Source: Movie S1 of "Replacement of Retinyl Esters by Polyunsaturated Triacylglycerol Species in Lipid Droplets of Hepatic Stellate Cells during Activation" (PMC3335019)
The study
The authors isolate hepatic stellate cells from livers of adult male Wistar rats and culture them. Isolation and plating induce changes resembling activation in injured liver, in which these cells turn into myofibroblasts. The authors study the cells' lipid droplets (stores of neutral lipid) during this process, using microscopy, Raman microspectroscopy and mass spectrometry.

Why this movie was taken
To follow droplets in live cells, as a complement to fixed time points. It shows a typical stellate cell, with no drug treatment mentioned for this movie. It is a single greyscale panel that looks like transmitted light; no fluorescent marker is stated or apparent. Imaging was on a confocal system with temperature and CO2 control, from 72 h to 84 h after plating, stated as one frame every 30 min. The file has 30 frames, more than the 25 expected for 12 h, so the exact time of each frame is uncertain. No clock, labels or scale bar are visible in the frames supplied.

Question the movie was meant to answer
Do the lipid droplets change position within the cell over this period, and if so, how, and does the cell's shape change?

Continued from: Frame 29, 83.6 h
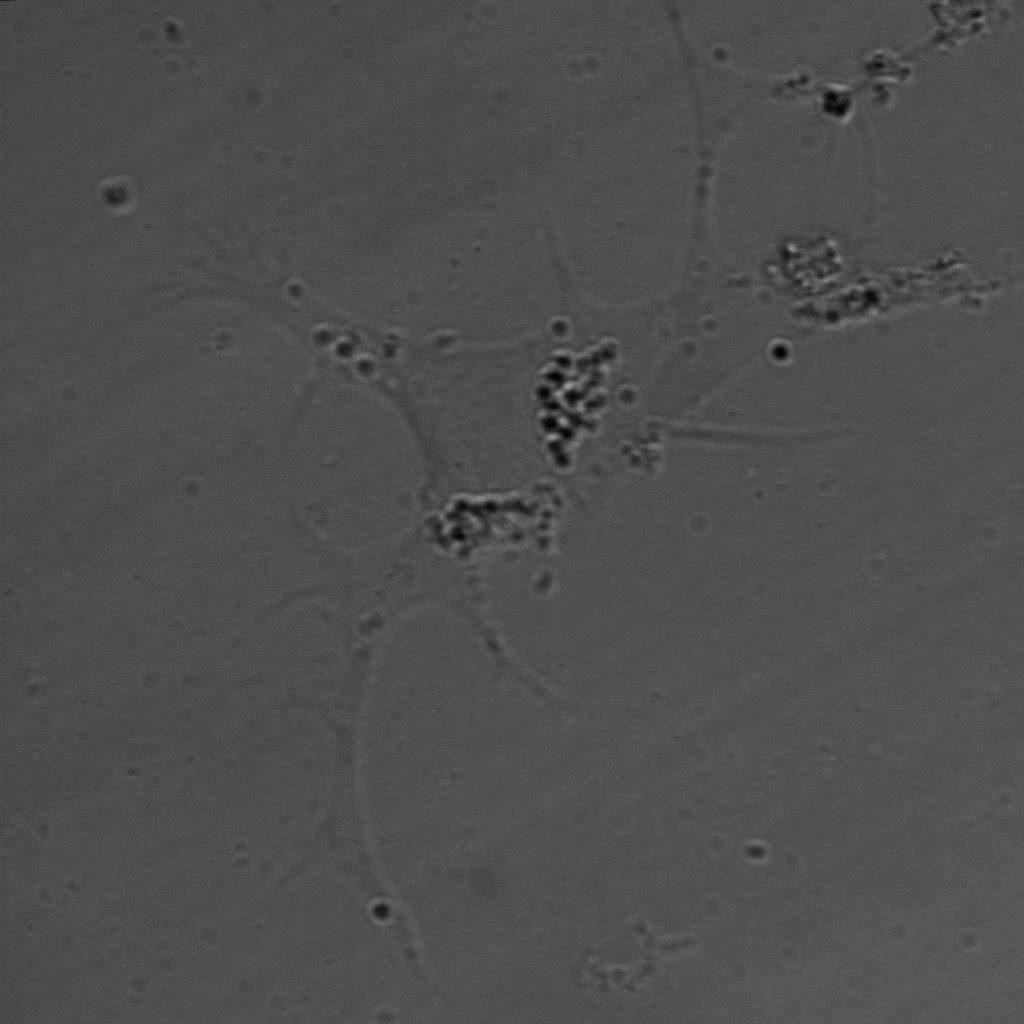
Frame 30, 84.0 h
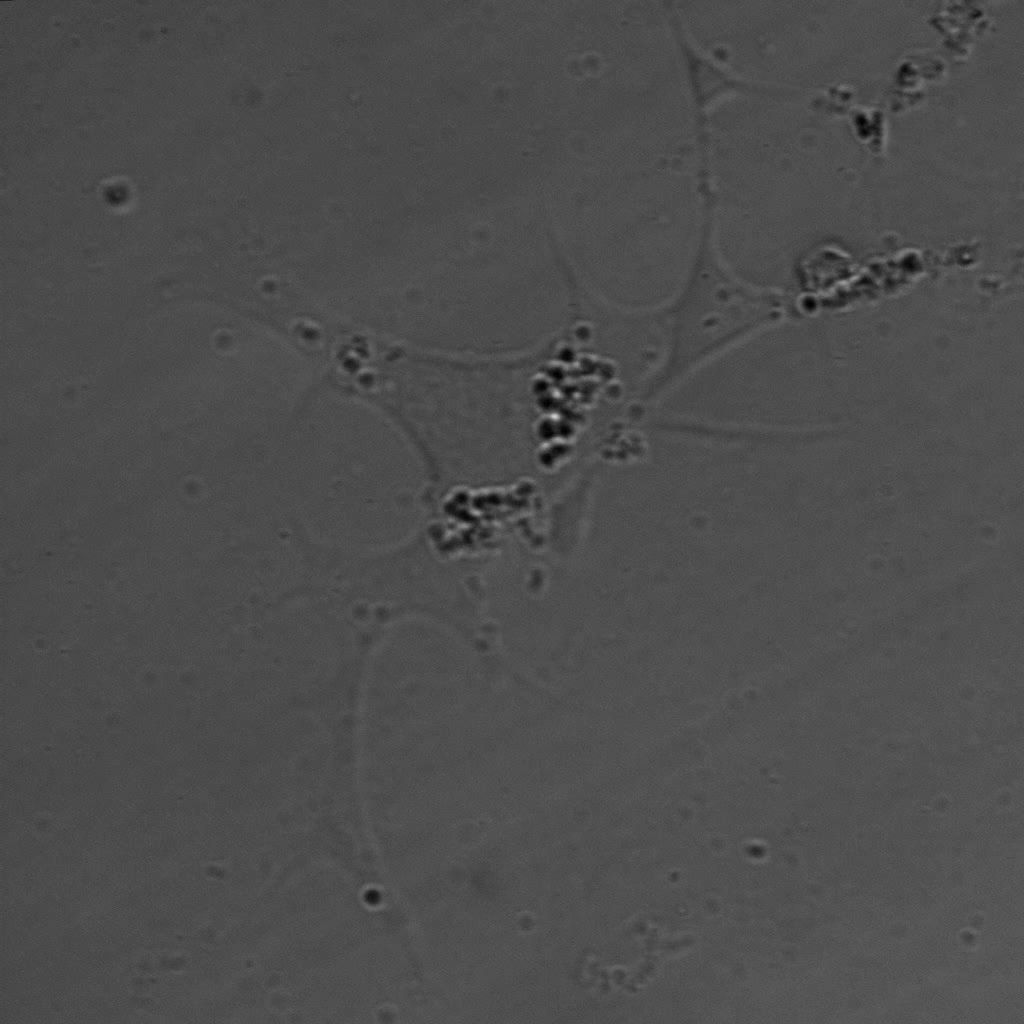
The cell holds its two droplet stores apart in this last interval, while the cytoplasm facing the neighbour is pulled taut. The upper cluster draws in its projecting arm, with a nearby single droplet now at its edge, and the lower cluster packs into a shorter block with no bridge between them. In the corner process, one droplet moves farther outward while others gather at its base. The long process's leading droplet backs up slightly again.

The process facing the neighbour is now a sharply concave, triangular sheet that tapers to the nearer, second droplet file, and a small web forms on the adjoining process. These shapes suggest actomyosin tension between anchored points, possibly including a cell–cell contact. A short, thin protrusion also appears beside the lower cluster.

The neighbouring droplet groups shift back, so their approach has stopped, at least for this interval. The lone large droplet is probably the one now at that file's near end, though its owner remains uncertain. The movie therefore ends with droplets still being repositioned and no clear depletion.

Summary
Hepatic stellate cells store retinyl esters and other neutral lipids in droplets, and in culture they turn toward myofibroblasts. At 72.0 h this cell is thinly spread and branched, with two main droplet stores beside its probable nucleus. By 75.3 h one flank has drawn in and the clusters have elongated with it. By 78.6 h four large droplets have gathered apart from the clusters, a string links the stores along the margin, and a single droplet has travelled far down the long process. That droplet turns back twice, after 79.4 and after 82.3 h. By 81.9 h the linking string has broken and the flanks have become deep arcs. Another brief bridge forms at 82.3 h. At 84.0 h the stores are compact, separate and about a fifth closer together than at the start, while a taut sheet reaches toward neighbouring droplet-rich cytoplasm. A minority of droplets has meanwhile spread outward along processes. Microtubule motors and actomyosin tension probably share the work, but neither was labelled or inhibited. Droplets are mostly redistributed, without clear depletion or fusion.

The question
Yes, the droplets change position. They cluster, string along margins, enter processes and return, with opposite movements at the same time. The long process's leading droplet shows this best, between 77.0, 79.4, 79.9, 82.3 and 84.0 h. Beneath this back-and-forth there is a modest net outward spread: the share of droplet area lying far from the point midway between the stores rises from about 2% at 72.0 h to about 15% at 84.0 h, mostly in the corner and long processes. Part of this reflects the body shifting relative to its processes, and most droplets stay near the nucleus. The cell's shape changes too: processes extend, retract and branch, and margins become concave, as comparing 72.0 h with 81.9 and 84.0 h shows. The movie answers both parts clearly for this one cell. It answers "how" only partly: it gives routes and reversals at half-hourly sampling with uncertain times, but no mechanism, true speeds or reliable lipid amounts. Ownership of the distant droplets is unresolved.

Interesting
First, four large droplets gather at 77.8 h and remain distinct at 78.6 h. By 79.4 h the group has broken up and three have joined the upper cluster. Droplet contact may therefore be reversible, with coats preventing fusion. I am confident of the grouping but not of the contact. Fast three-dimensional imaging with lipid dye and labelled perilipins would test it.

Second, the long process's leading droplet reverses after its main outward run and again after 82.3 h. In COS1 cells, kinesin-1 and dynein drive lipid droplets in opposite directions (PMC4976208), which could explain this. The branch point beside it moves much less than the droplet, so carriage by retraction of that stretch is less likely, although the far end of the process does fade and shorten late on. Actomyosin could also act directly, since it recruits droplets independently of microtubules in zebrafish embryos (PMC4650301). The reversals are clear and the cause is not. Labelled microtubules, substrate-fixed tracking and acute motor inhibition would separate these.

Third, a patch of fine droplets beside the upper cluster at 72.0 and 75.3 h merges with it by 76.6 h, and a similar patch is apart again at 81.9 and 84.0 h. Cells may sort droplets by size, age or composition. My confidence is low: focus affects apparent size, and these may be other vesicles or a different group. Photoactivatable droplet tags and live Raman imaging could establish identity and composition.

